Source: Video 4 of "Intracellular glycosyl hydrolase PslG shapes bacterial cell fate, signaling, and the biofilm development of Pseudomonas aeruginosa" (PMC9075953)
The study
The authors delete or mutate pslG, a gene in the operon that makes the exopolysaccharide PSL, and follow single cells, biofilms and signalling in this bacterium.

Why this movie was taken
It follows cells of the PBAD-psl ΔpslG strain, which lacks pslG and makes PSL only when arabinose is supplied. The starting material is cells arranged in a long chain. Purified PslG, an enzyme known from earlier work to hydrolyse PSL, is supplied from outside; the exact moment of addition relative to the first frame is not stated. The view is a single greyscale transmitted-light panel with no fluorescent marker, so PSL itself is not visible. The caption gives one frame per minute for 0.5 h, played at 5 fps; the file holds only about 14 distinct images, so the real time covered may be shorter. No clock is printed. Scale bar 5 µm.

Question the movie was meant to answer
Does externally supplied PslG have any effect on the arrangement of the cells in a chain, and if so, when?

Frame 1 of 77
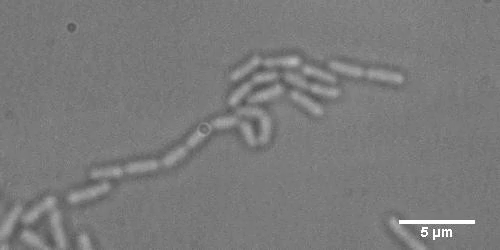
These are rod-shaped *Pseudomonas aeruginosa* cells, which grow lengthwise and divide across the middle. After septation, daughters normally part at their new poles and move off, often by type IV pili or flagella. This strain makes PSL, a sticky exopolysaccharide whose repeat holds mannose, glucose and rhamnose (PMC6813494), only when given arabinose, and it lacks PslG, the hydrolase encoded in the same operon. Without PslG, PSL may persist between sister cells and keep them tethered after division. Supplying the enzyme from outside tests whether cutting extracellular PSL can release them, or whether the cells are joined by something the enzyme cannot reach, such as an unfinished envelope.

At this point the cells are still arranged as a lineage that has divided repeatedly without dispersing. Rods roughly 2 to 3 µm long sit pole to pole in a gently curving file, with narrowed or paler-edged junctions marking completed or late septation. Farther along, the file bends into a tight hook and then stacked, roughly parallel rows, probably because growing cells buckled while their ends stayed connected. Some neighbours are already offset or slightly apart, so not every link is necessarily intact: at the file's far end, a longer rod lies beside the last cell rather than end to end with it. PSL is invisible here, and a single frame cannot show whether the enzyme has begun to act.

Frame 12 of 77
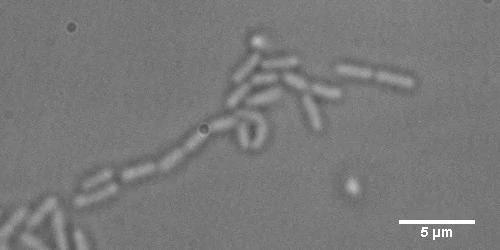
The chain is starting to come apart at some junctions while others hold. A rod that bridged the stacked rows and the outlying pair has left its place, and that pair has drifted outward still joined pole to pole. In the lower row, one rod has swung steeply away from its neighbours, as if pivoting near one pole. At the opposite end of the file, the last cell has slipped out of line, opening a gap of roughly half a micrometre. The middle of the file and the hook remain connected.

Such uneven release would fit PslG cutting PSL to different extents at different junctions, leaving weakened links that growth, pili, flagella or fluid motion could break. That is an inference: already loose cells might also move like this without enzyme. A defocused rod and bright, probably end-on cells also appear, and a separate rod has gone, so some cells are mobile, but the departed rod cannot be identified among them.

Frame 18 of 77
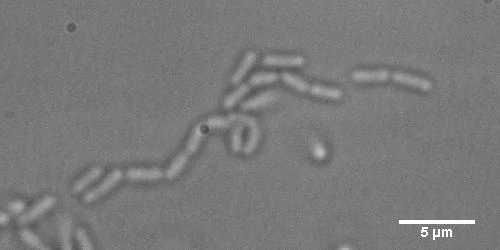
The junctions are now giving way or loosening to different degrees. The rod that had pivoted outward from the lower row has left its place, and the two neighbours at its former pivot lie end to end. It may have swum off or tipped upright into the bright, probably end-on cell nearby, but that cell could equally be the one already present. The outlying pair has drifted about another micrometre away, still joined pole to pole.

At the far end of the file, the break noted earlier has widened: the short end cell, about 2 µm long, now stands roughly 1.7 µm from its former neighbour. The file still looks continuous there because the longer rod, nearly 3 µm, that had lain alongside has brought its own pole to within about half a micrometre of the vacated end. That is a new contact by a different cell, perhaps sticky, perhaps chance, and not the old link re-forming.

The rest of the long file remains connected but has changed from a smooth curve to a zigzag, with straight rods bent sharply at their junctions. This suggests flexible links, as expected of a polymer tether, perhaps one weakened by PslG; bending alone does not prove cutting. In the stack, one rod's pole has blurred, probably as it lifts from the surface. The hook still holds.

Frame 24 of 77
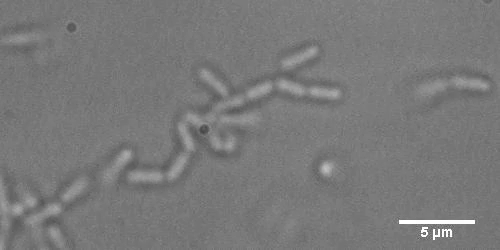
The assembly is breaking into shorter linked groups, with loss of contact now clearer than in earlier frames. At the far end of the long file, the longer rod that had come up to the vacated end has swung out of line, leaving its nearer pole about 1.3 µm off, so that contact was brief. The original end cell is probably the short, slightly blurred rod now almost 3 µm from the file, beside the distant cluster. Above the stacked row, two rods have moved independently: one has rotated steeply and the other has turned and shifted outward. The outlying pair has travelled about 4 µm farther away, bending at its shared junction but staying joined.

The four-cell row still holds end to end, and the central file folds more sharply. The hook has shrunk in outline and blurred, probably because its cells tilted or lifted rather than separated cleanly.

Loss at some junctions while others only flex fits uneven PSL cutting by PslG, with flow or cell motility pulling weakened links apart. Without an untreated comparison here, motion alone could explain some of it. A new blurred rod nearby cannot be traced to the chain.

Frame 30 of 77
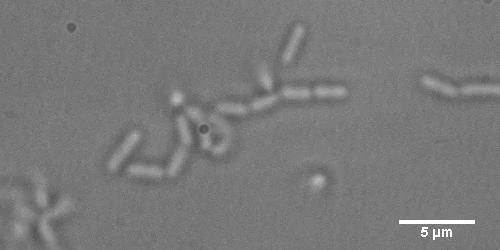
The links are still behaving as hinges, and little new separation is clear here. The four-cell row keeps its junctions but changes the bends between its rods, so its two outer cells now lie almost straight. The outlying pair drifts slightly farther out and reverses its bend without parting. The hook comes back into view as a small ring, which supports the earlier reading that its cells had tilted or lifted. The blurred rod beneath the row has probably swung down into that ring.

The rod that had turned above the row's inner end has left its place. It may now be the bright, end-on cell near the hook or the tilted rod touching the middle of the row. The other rod above the row turns and shifts farther away, confirming that it is free. The long rod near the file's end slides past it: the pole that had briefly met the file is now about 2.5 µm away, while the other pole comes within about 1 µm. This looks more like a loose cell drifting by than one held at that first pole. The cells beyond it draw away into a blurred cluster.

Partial PSL cutting by PslG would explain flexible, uneven links, but bending alone does not prove it.

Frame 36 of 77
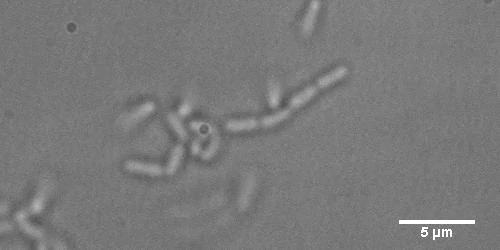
The assembly is now losing cells around its edges while its core links hold. The long rod near the file's end has moved almost 3 µm and swung round, one end blurred as it lifts, and lies roughly 3 µm from the file's outer pole, so it is moving freely. The free rod above the row moves about 2 µm farther out, and the outlying pair has left the view, so its last junction can no longer be judged.

The four-cell row swings as a unit into a smooth arc, all three junctions intact, carrying the tilted rod beside it. Its inner end now stands about half a micrometre from the ring, possibly a new break. The file beside the ring bends sharply at one junction, and the end-on cell has tipped partly over.

PslG probably leaves some PSL links cut and others intact, but drag and motility could also choose which ones part.

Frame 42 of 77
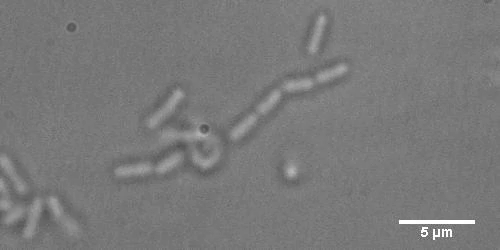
The assembly now behaves as several separate groups rather than one chain. The four-cell row keeps all three junctions but reverses its curve, and its inner cells swing steeply while its outermost cell barely moves. Its inner pole stays over half a micrometre from the ring through this swing, which strengthens the earlier suspicion of a break, although an invisible strand could remain. The tilted rod has left the row's side, so its contact was probably loose.

Beside the ring, the two outer cells of the bent file straighten into a joined pair. The next rod seems to have turned flat and blurred across the ring's top, perhaps opening that junction, though its identity is uncertain. The long free rod swings back about 2 µm toward the core without attaching, and the distant cluster now resolves into splayed rods.

Persisting pole-to-pole links beside lost ones still fit incomplete PSL cutting by PslG. The ring may be a bent cell, or cells with blurred junctions.

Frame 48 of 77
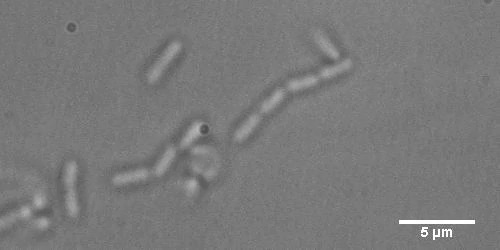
The core is keeping its links between cells while freed cells keep moving around it. Beside the ring, the rod that lay blurred across the top has come down into focus, pole to pole with the joined pair, making a bent three-cell file. I suggested that junction might be opening; it appears to have held and only flexed.

The four-cell row barely moves and keeps all three junctions. Its inner pole now stands more than 1 µm from the ring, making that break more likely. The ring blurs and its outline becomes patchy, so it may be several cells tilting and loosening rather than one bent cell.

The long free rod moves about 3 µm away, and the free rod above the row swings until its pole nearly touches the outermost cell. In the distant cluster, one rod now stands apart.

If PslG is cutting PSL, the surviving junctions probably retain uncut polymer or unfinished septa. The end-on cell below the row has gone; the bright one beside the ring cannot be matched to it.

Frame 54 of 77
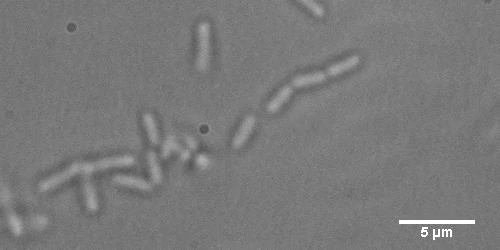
The four-cell row has now released one of its cells. This is the clearest break in it so far, because the junction held through every earlier swing. The inner cell stays near its old position while the other three shift outward, leaving about 1 µm between poles that had met; those three remain joined end to end. PslG may have kept cutting PSL until too little was left to resist drag or motility, though mechanical fatigue or final septum splitting could give the same delay.

Beside the core, the three-cell file folds into a sharp angle with its poles still close, so those links flex more than they fail. The ring has opened into scattered, defocused pieces, supporting several tilted cells over one bent cell.

The rod touching the row's outermost cell has left, so that contact was not lasting; it may be the rod at the field edge. Rods meeting at a T near the distant cluster probably came from it, and could be touching by chance.

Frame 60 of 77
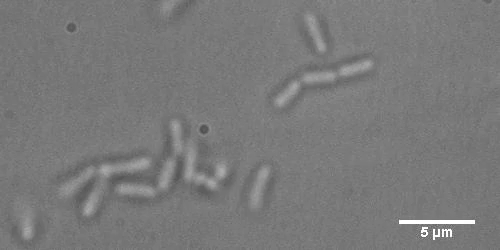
The four-cell row has lost its inner cell for good: nothing now lies beside the vacated pole, confirming that the junction broke. The lone rod standing about 4 µm away may be that cell, carried almost 4 µm. It looks about half a micrometre longer than the released cell did, though, so a blurred, tilted end may be stretching its outline, or it may be another free rod. The three remaining cells shift outward together with both junctions intact. Breaks that become lasting beside links that survive still fit gradual, incomplete PSL cutting by PslG, with drag or motility completing each separation.

The ring now resolves into a rod joined to a kinked string of shorter, probably tilted cells. I called these pieces scattered, but they seem to have stayed linked while out of focus. The neighbouring three-cell file also keeps its poles together as its fold opens.

The rods meeting at a T travel together by about 1 µm, making a chance contact less likely, although the outer rod has pivoted and may be separating by about half a micrometre. The free rod above the core has left its place, and another lies close to the three-cell row; neither can be traced with certainty.

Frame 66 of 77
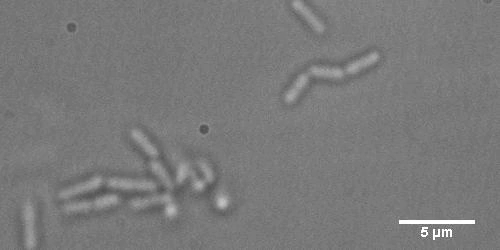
Surviving links are still flexing rather than failing, and no new lasting break is clear. In the three-cell row, the arc turns into a zigzag as the group drifts about half a micrometre outward, yet both junctions hold. Its companion rod moves about 1 µm farther away, so any contact was loose.

In the core, the three-cell file's outer rod swings toward the T group, with its junction to the middle cell holding. A new end-on cell beside the far junction obscures whether that link remains. The kinked string folds and blurs again but stays clustered.

At the T, the lower rod swings parallel to the others, breaking up the T. The top two rods now line up with poles close, weakening my suggestion that the outer one was separating. The lone rod beyond the core has left its place; the bright end-on cell nearby may be that cell, tipped upright.

These hinges probably still contain uncut PSL or unfinished septa; motion alone cannot show PslG acting.

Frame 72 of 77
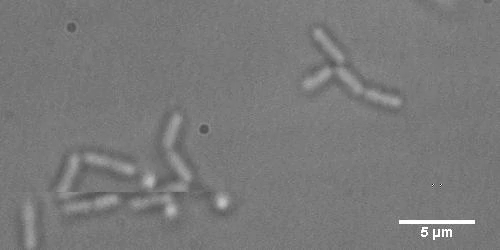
The surviving hinges are still swinging without a clear new break, though only the upper part of the scene can be judged because the lower strip is a repeat of the previous frame.

The three-cell row drifts outward and flips its bend, keeping its poles close. Its companion rod travels about 2 µm with it, and one of its poles now almost meets the row's inner junction, making a Y. I called that contact loose; the rod may be held by an unseen PSL strand, have re-adhered, or simply have drifted there.

In the core, the three-cell file's outer two rods swing together, and what looks like its third cell still reaches the middle cell's pole, so that obscured link probably holds. The aligned pair from the T bends sharply with poles close, strengthening the case for a link. The kinked string has left its place; the new end-on cell nearby could be part of it.

PslG may have softened these links without severing them.

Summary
*P. aeruginosa* daughters normally part after septation. Here arabinose-induced PSL, without PslG to cut it, probably keeps sisters tethered pole to pole. Purified PslG is expected to cut that tether from outside. The file holds 13 distinct images, so at one minute each it spans roughly 12 minutes.

At frame 1 the cells formed a long file that folded into a hook and stacked rows, with some neighbours already offset. By frame 12 (about 2 min) some rods had pivoted or left, and the file's end cell had slipped from its neighbour; by frame 18 (about 3 min) it stood nearly 2 µm away, while a different, longer rod briefly took its place. By frame 24 (about 4 min) the stack had opened into a four-cell row with free rods nearby, and a pair was drifting away. By frame 42 (about 7 min) the chain was several separate groups. The row held through repeated swings, then lost its inner cell at frame 54 (about 9 min); nothing had rejoined its end by frame 60. Surviving junctions flexed like hinges through frame 72 (about 12 min), when short linked groups remained. The chain thus came apart junction by junction and incompletely.

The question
Partly. With PslG supplied, the chain broke into short groups and single cells, as expected if the enzyme cuts PSL between sisters. Loosening was visible by frame 12, lasting separation at the file's end by frame 18, and separate groups by frame 42. Frames 54 and 60 give a clear late break: a row junction that had held for several minutes parted and stayed open, though the released cell cannot be followed with certainty afterwards. Disassembly was incomplete at frame 72.

The movie alone does not prove that PslG caused this. It has no untreated or inactive-enzyme chain, PSL is invisible, and drag or motility could also break links. In the paper's movie of this strain forming chains, whose caption mentions no added enzyme, rods mostly stay joined over many 5-minute intervals while they grow, which favours an enzyme effect. Late in that movie some groups also shift away, so it is not a matched control. Because the addition time is unknown, these times are not delays after treatment.

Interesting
1. Junctions in the same chain failed at very different times. Older junctions may hold less PSL, or newer ones may have unfinished septa that PslG cannot cut. The unevenness is clear; its cause is a guess. Lineage tracking with a PSL-binding lectin and a membrane dye would test it.

2. Surviving junctions bent sharply and reversed while the rods stayed straight (frames 24, 42 and 72). This suggests separate envelopes joined by a flexible tether. I am fairly sure of the hinging, but junctions also kink in the chain-forming movie, so it is not by itself a sign that PslG softened them. Bend angles with active and catalytically dead PslG, plus photobleaching of cytoplasmic GFP to test whether neighbours share cytoplasm, would help.

3. Cells tilted, stood on end or left between images, and the row's late break followed repeated swings. Movement may finish what the enzyme starts, but flow and active motility look alike here, so confidence is low. Flagellum- and pilus-deficient versions of the strain, treated in still medium and controlled flow, would separate these.

